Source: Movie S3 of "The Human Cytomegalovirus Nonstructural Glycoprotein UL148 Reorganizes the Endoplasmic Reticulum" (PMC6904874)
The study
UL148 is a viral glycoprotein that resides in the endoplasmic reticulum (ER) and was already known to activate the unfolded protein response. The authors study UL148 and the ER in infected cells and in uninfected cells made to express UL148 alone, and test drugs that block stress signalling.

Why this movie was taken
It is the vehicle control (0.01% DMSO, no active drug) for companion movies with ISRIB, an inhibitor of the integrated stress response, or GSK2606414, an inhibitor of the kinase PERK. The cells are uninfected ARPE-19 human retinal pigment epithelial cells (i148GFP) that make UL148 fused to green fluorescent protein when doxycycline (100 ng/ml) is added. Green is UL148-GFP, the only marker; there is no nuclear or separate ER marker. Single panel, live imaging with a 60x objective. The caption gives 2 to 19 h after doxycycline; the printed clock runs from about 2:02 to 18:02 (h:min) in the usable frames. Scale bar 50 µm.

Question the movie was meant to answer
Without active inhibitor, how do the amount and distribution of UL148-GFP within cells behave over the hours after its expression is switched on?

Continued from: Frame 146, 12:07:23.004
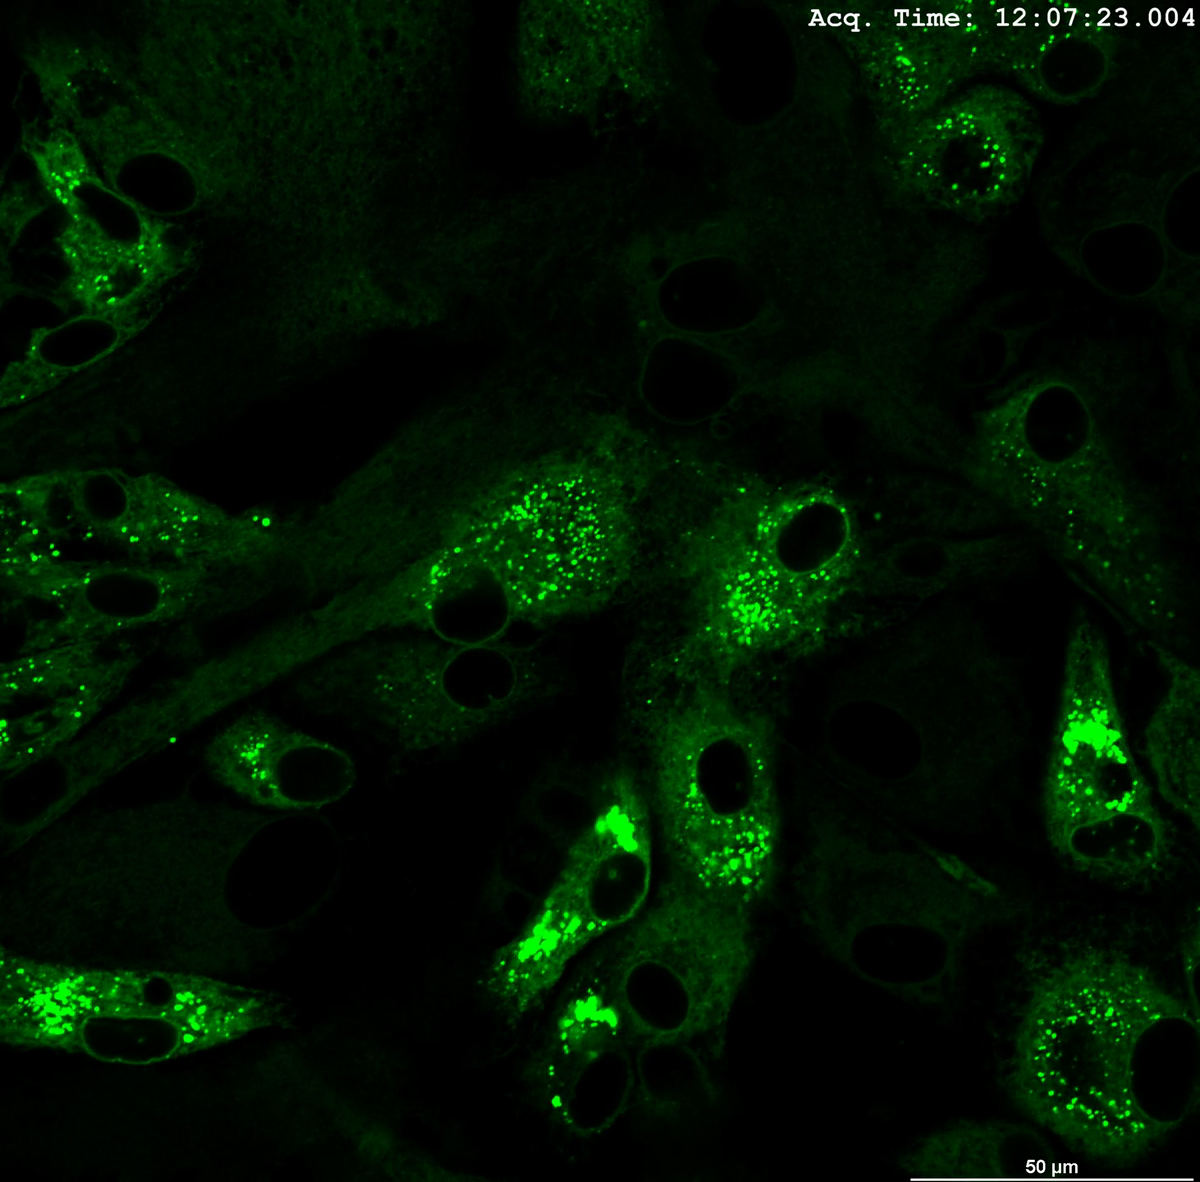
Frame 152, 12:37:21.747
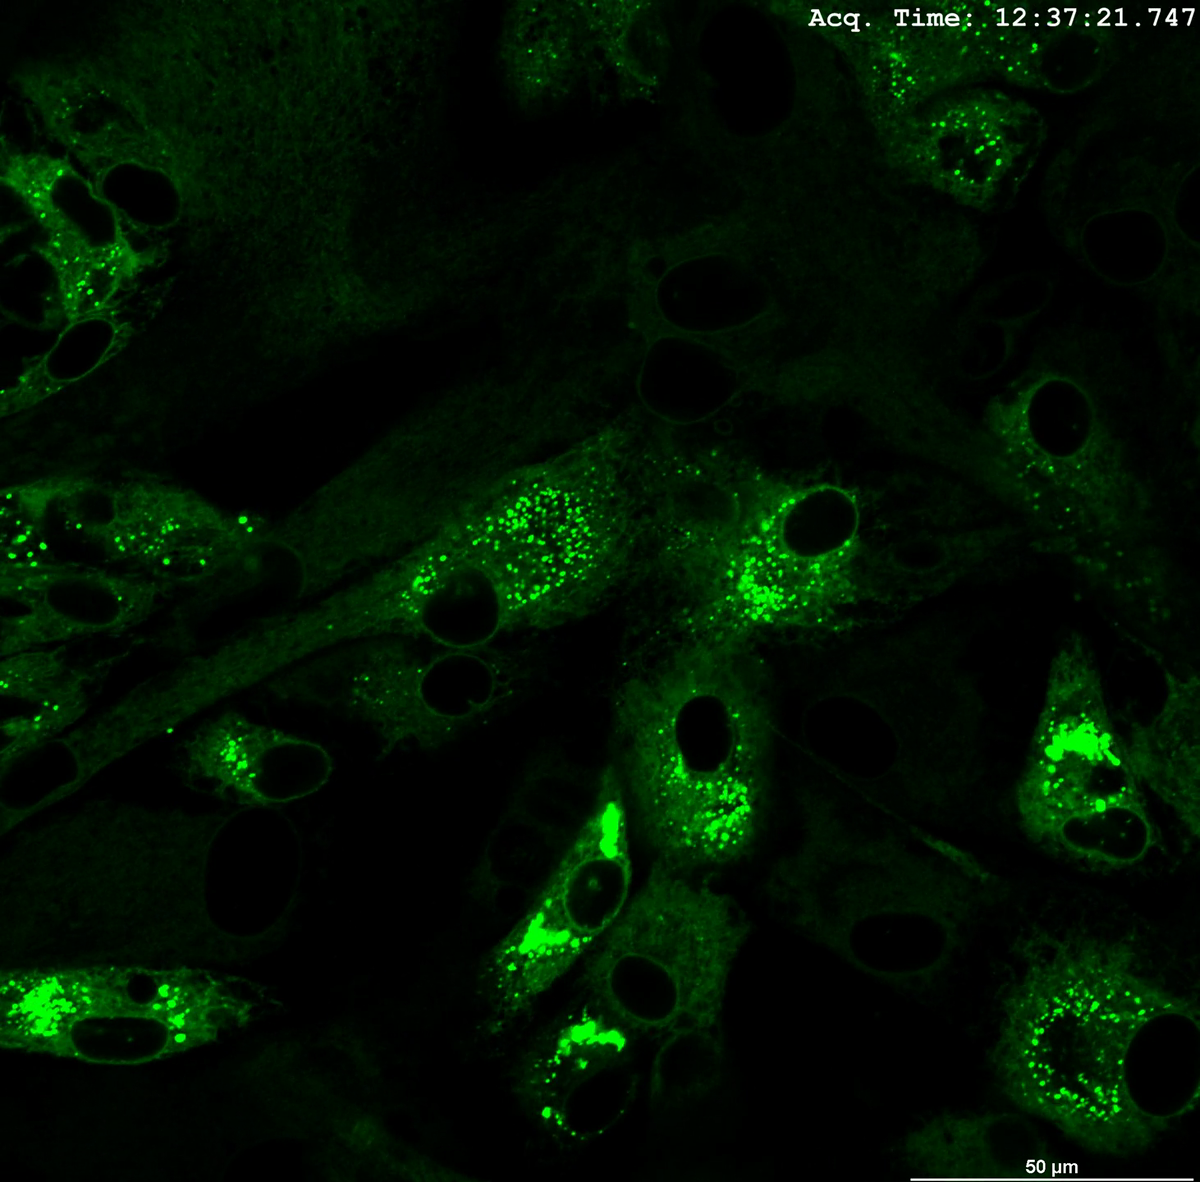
The cells reshape and repack their UL148-GFP bodies without clearing them, and the clumps follow changes in cell shape. As the narrow cell thins, its upper clump is gradually drawn out along the tip and its lower one condenses into a wedge. In the right-edge cell, which shortens its taper and broadens again, the dense mass spreads into a wider band. Such compliance suggests packed small bodies or a soft, ER-linked material rather than one rigid aggregate, although a changed optical section could alter their outlines.

The lower-left cell's puncta gather into a denser clump on one side of its nucleus and fewer, coarser bodies on the other, consistent with continued coalescence; individual fusions remain unresolved. The tapering cell drifts away from its dim lower neighbour and carries its puncta patch along under the nucleus, so the bodies travel with the cell's interior. Reticulum and nuclear rims stay labelled in most cells, and several weak expressers still lack large bodies.

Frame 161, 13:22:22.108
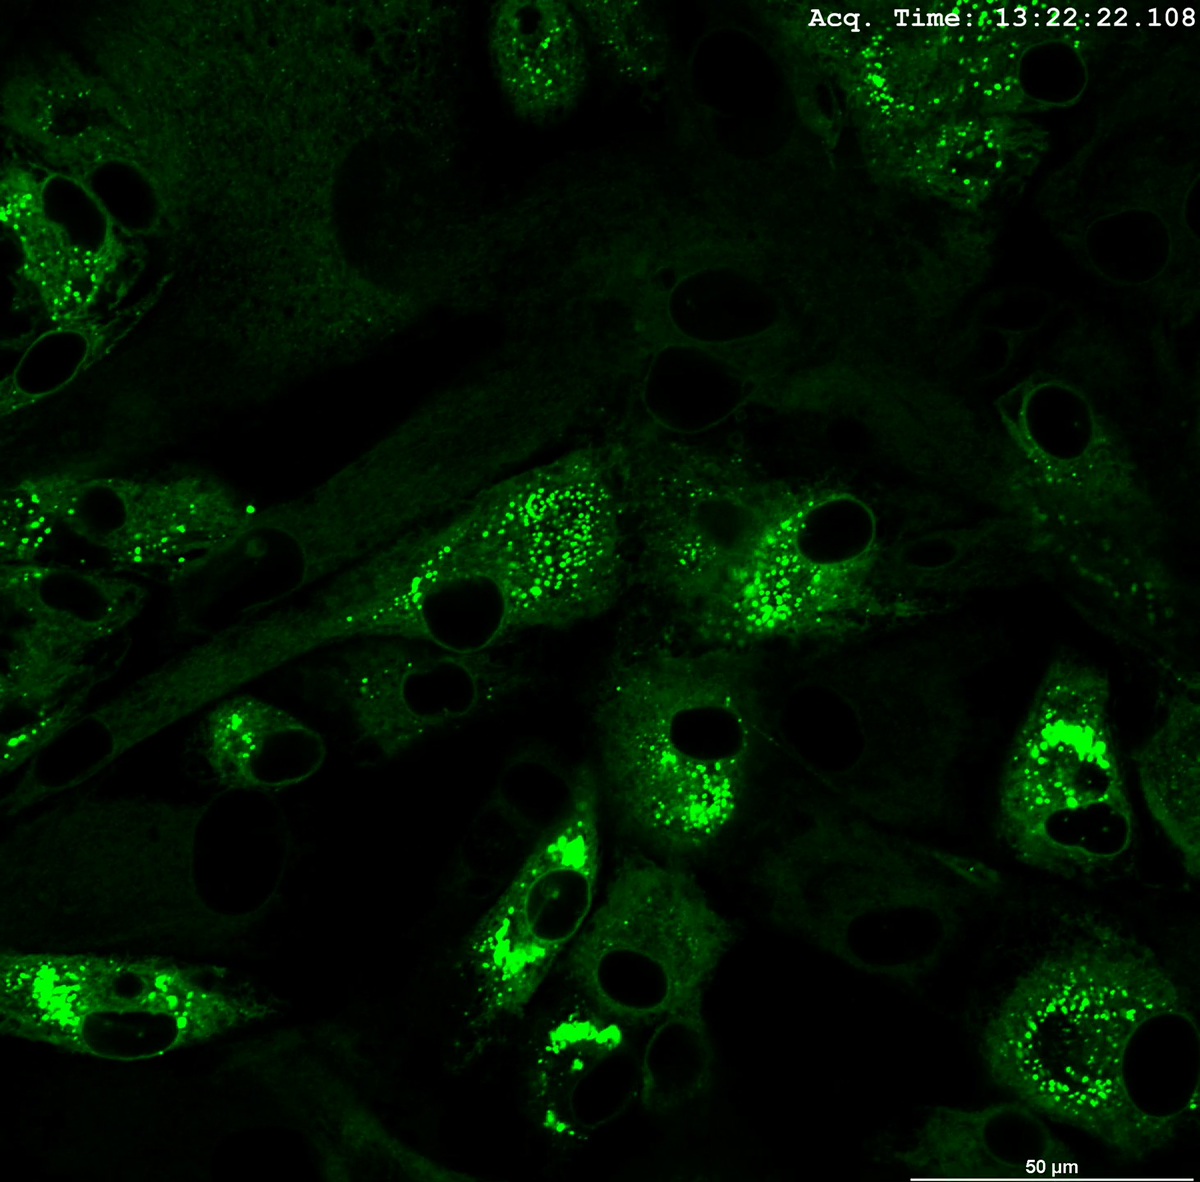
The cells keep UL148-GFP in bodies that can loosen as well as gather, so tight clumping does not mean irreversible fusion. As the narrow cell broadens, its drawn-out upper clump shortens and rounds by about 13:02, while its lower wedge opens into separate bodies. This favours packed small bodies over a single fused mass there, although optical section may contribute. The rounded cell's large clump, by contrast, stays compact.

Elsewhere the bodies coarsen: the elongated cell and its right-hand neighbour now hold larger, more distinct ones, probably through continued recruitment or local coalescence. Between them a dim cell's nucleus comes back into section by 12:37, and a small group of puncta beside it becomes clear by 12:57. These could be new bodies in a weak expresser, or survivors in the early punctate cell, which dropped from view at this spot.

The tapering cell's nucleus turns from upright to nearly horizontal between about 12:42 and 13:02, yet its patch stays beneath, so the bodies are probably held by surrounding cytoplasm rather than fixed to the nuclear surface. Nuclear rims and reticulum remain labelled, with no general clearance.

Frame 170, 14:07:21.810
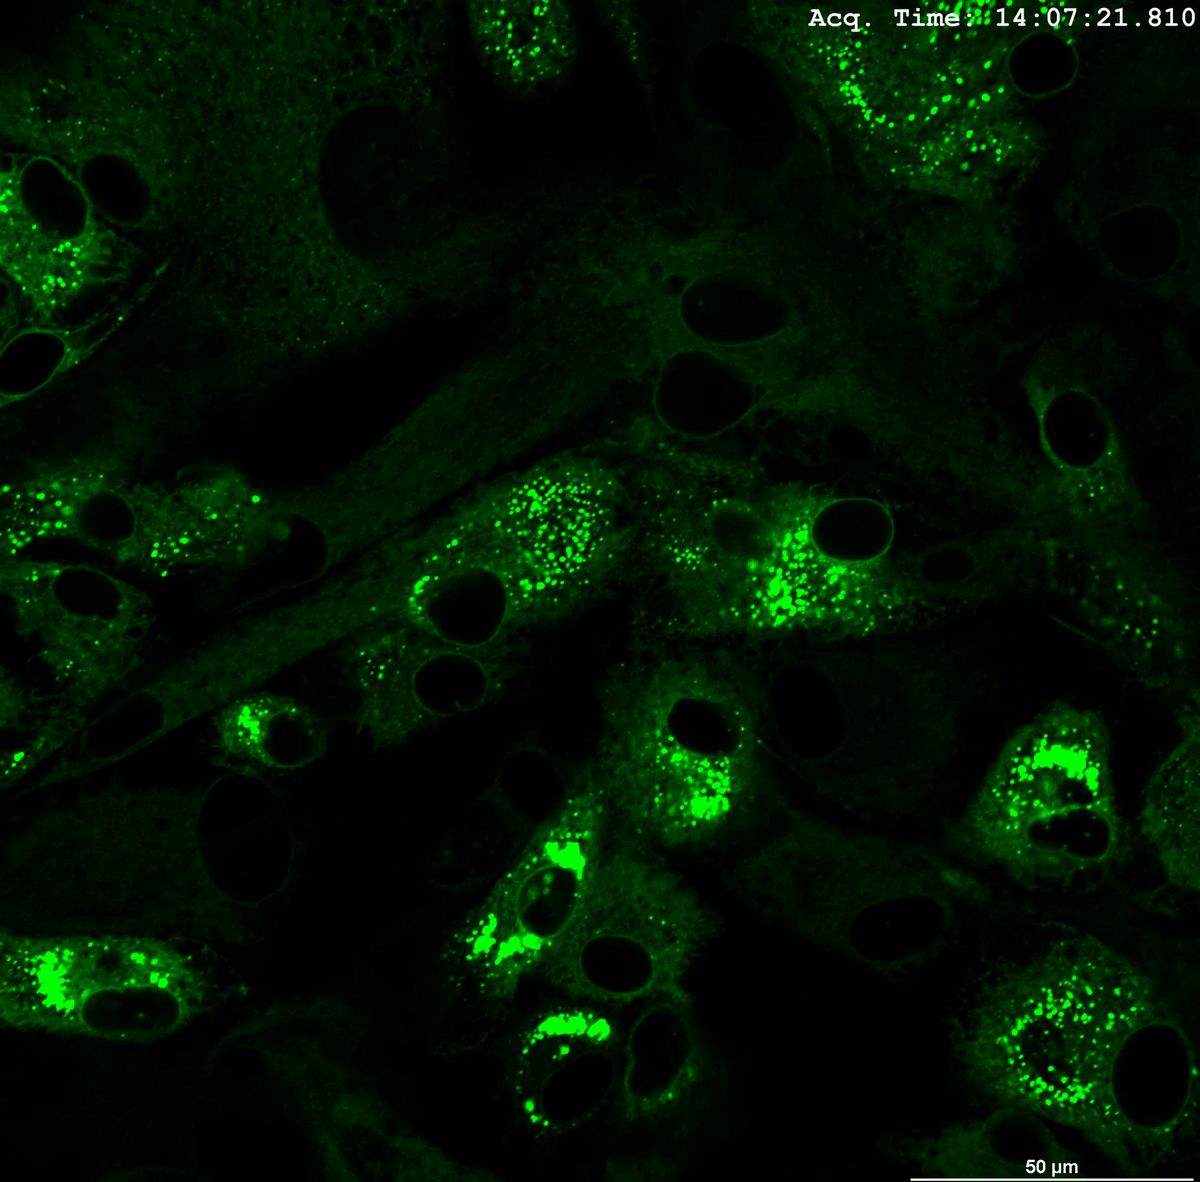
The cells now mainly keep and repack the UL148-GFP bodies they have, while some weak expressers add to theirs. As the right-edge cell gradually loses its taper and rounds, its dense mass stays a compact band on the far side of the vacuole-like space from the nucleus. The bodies therefore survive another shape change as a cohesive group. The narrow cell's lower bodies collect into a band hugging its nucleus, and the rounded cell's clump becomes a smoother arc. Close packing or partial fusion could explain both.

Puncta become more numerous or distinct in the faint cell below the elongated cell's process and in a weak expresser near the right edge, probably through continued recruitment. The rounded cell's dim neighbour gains a brighter nuclear rim and perinuclear ER from about 13:52, through accumulation, contraction or a changed optical section.

The narrow cell's nuclear outline now contains several spots, compatible with more envelope folds entering the section. Labelled ER persists, with no general clearance of bodies.

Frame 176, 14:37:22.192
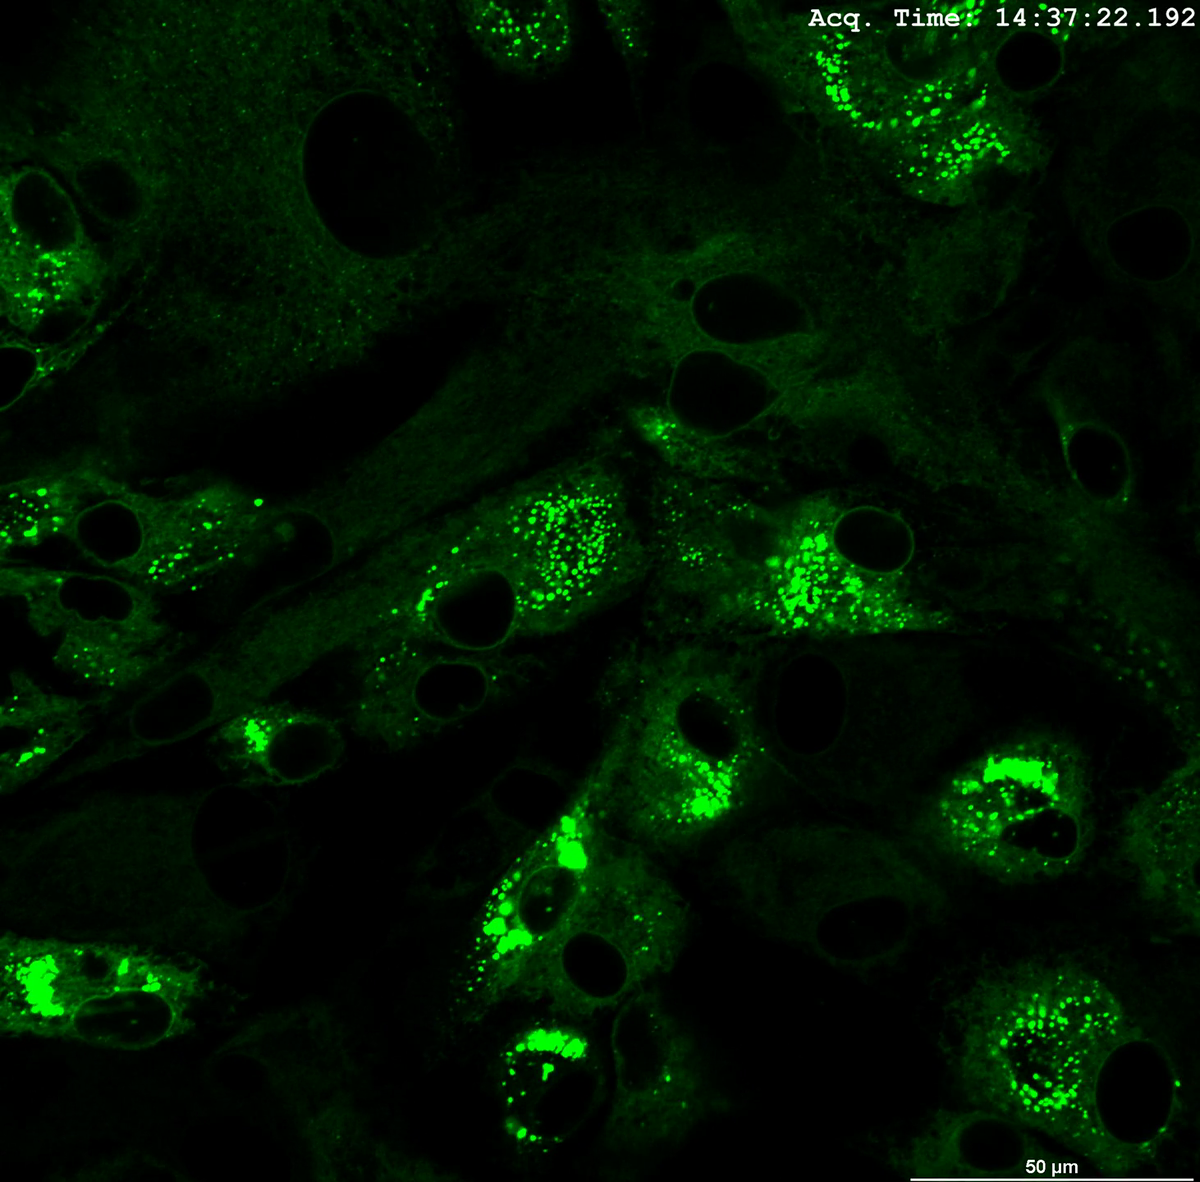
The cells still recruit lagging neighbours into making UL148-GFP bodies while older bodies are rearranged. The narrow cell's broad neighbour, mainly reticular until now, gains faint puncta that become bright and distinct from about 14:27, while its ER stays labelled. The large weak expresser around the paired nuclei is close behind: its diffuse ER signal rises by roughly a quarter and the first scattered puncta stand out. A reticular phase of many hours therefore still ends in clustering, as expected if UL148 slowly reaches a local threshold.

The narrow cell lengthens again: its upper clump stretches into the tip and its lower band opens into a line of separate bodies beside the nucleus, so that packing is reversible. The right-edge cell rounds further, yet its dense mass remains a cohesive band. The upper-right cell's bodies look coarser and gather into groups as a neighbouring nucleus comes into view, so coalescence and optical section are hard to separate.

The rounded cell's dim neighbour loses the bright nuclear rim noted earlier, so that gain was more likely contraction or optical section than accumulation.

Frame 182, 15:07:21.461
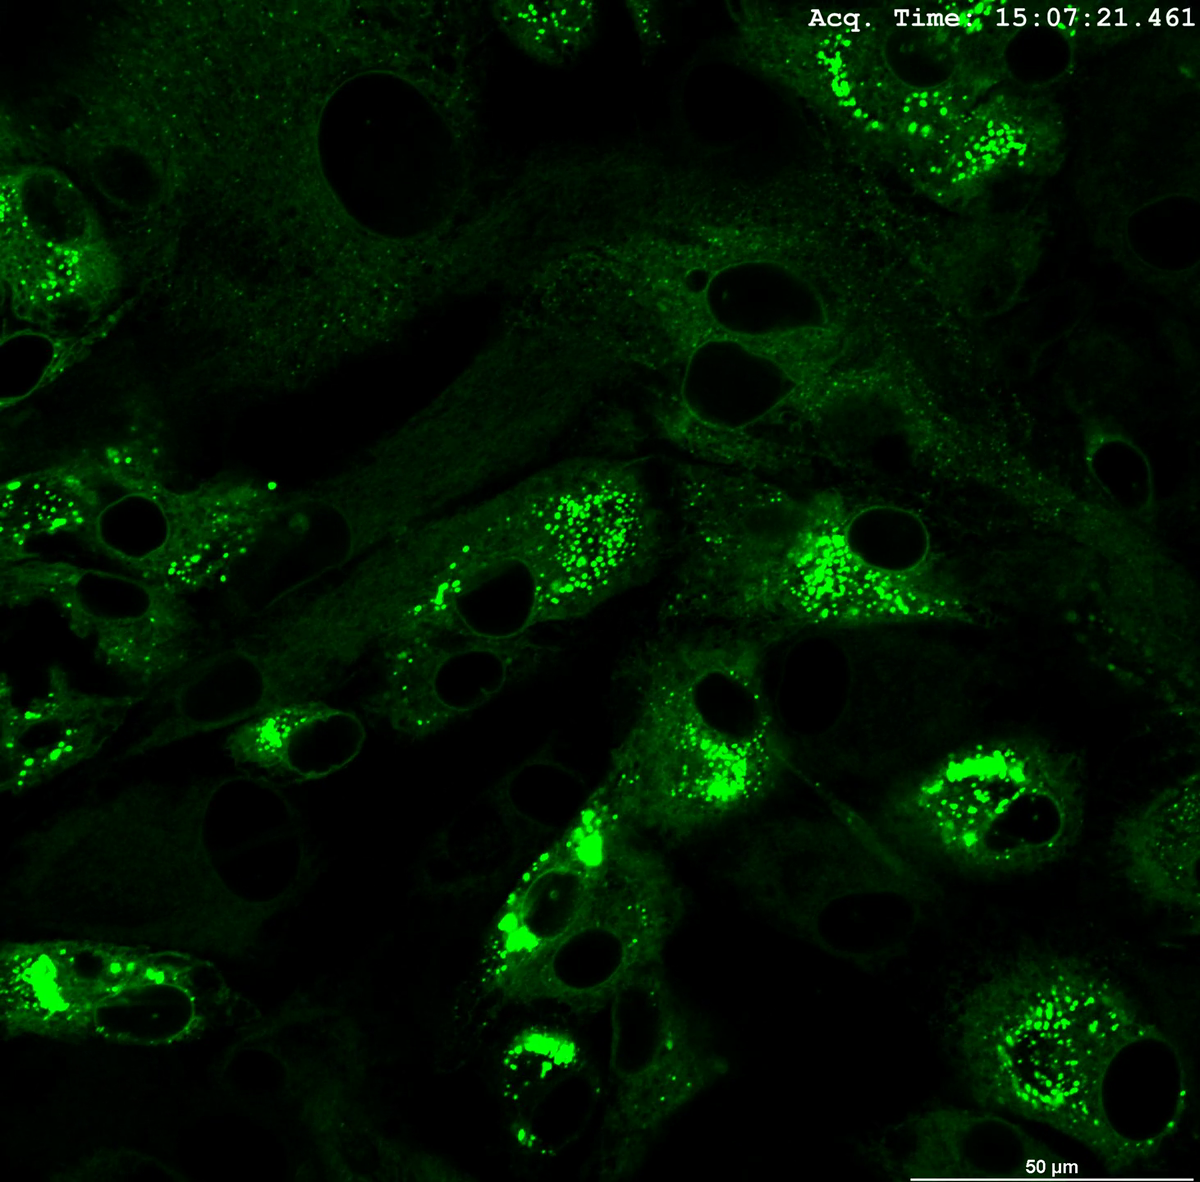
The large weak expresser around the paired nuclei starts converting: countable UL148-GFP puncta in its cytoplasm rise about threefold in this half hour, while its diffuse ER signal rises only slightly. Accumulation in the ER thus came first and clustering followed, as a threshold would predict, though a changed optical section could help.

Unclustered ER signal can also enter thin extensions. A hair-thin thread from the tapering cell toward its dim lower-right neighbour, faintly visible for over two hours, thickens from about 14:47 and is broader away from the cell by 15:07. It carries weak, ER-like signal and few small puncta, while the large bodies stay beneath the nucleus. Most likely ER tubules occupy a narrow process and dense bodies are excluded or less mobile, but the far part could belong to a neighbour.

Bodies keep regrouping locally: the narrow cell's lower line draws back into a dense clump, again showing reversible packing, whereas the small cell below the elongated cell's process keeps a dense clump with a few separate spots. Nuclear rims stay labelled and the large bodies show no general clearance.

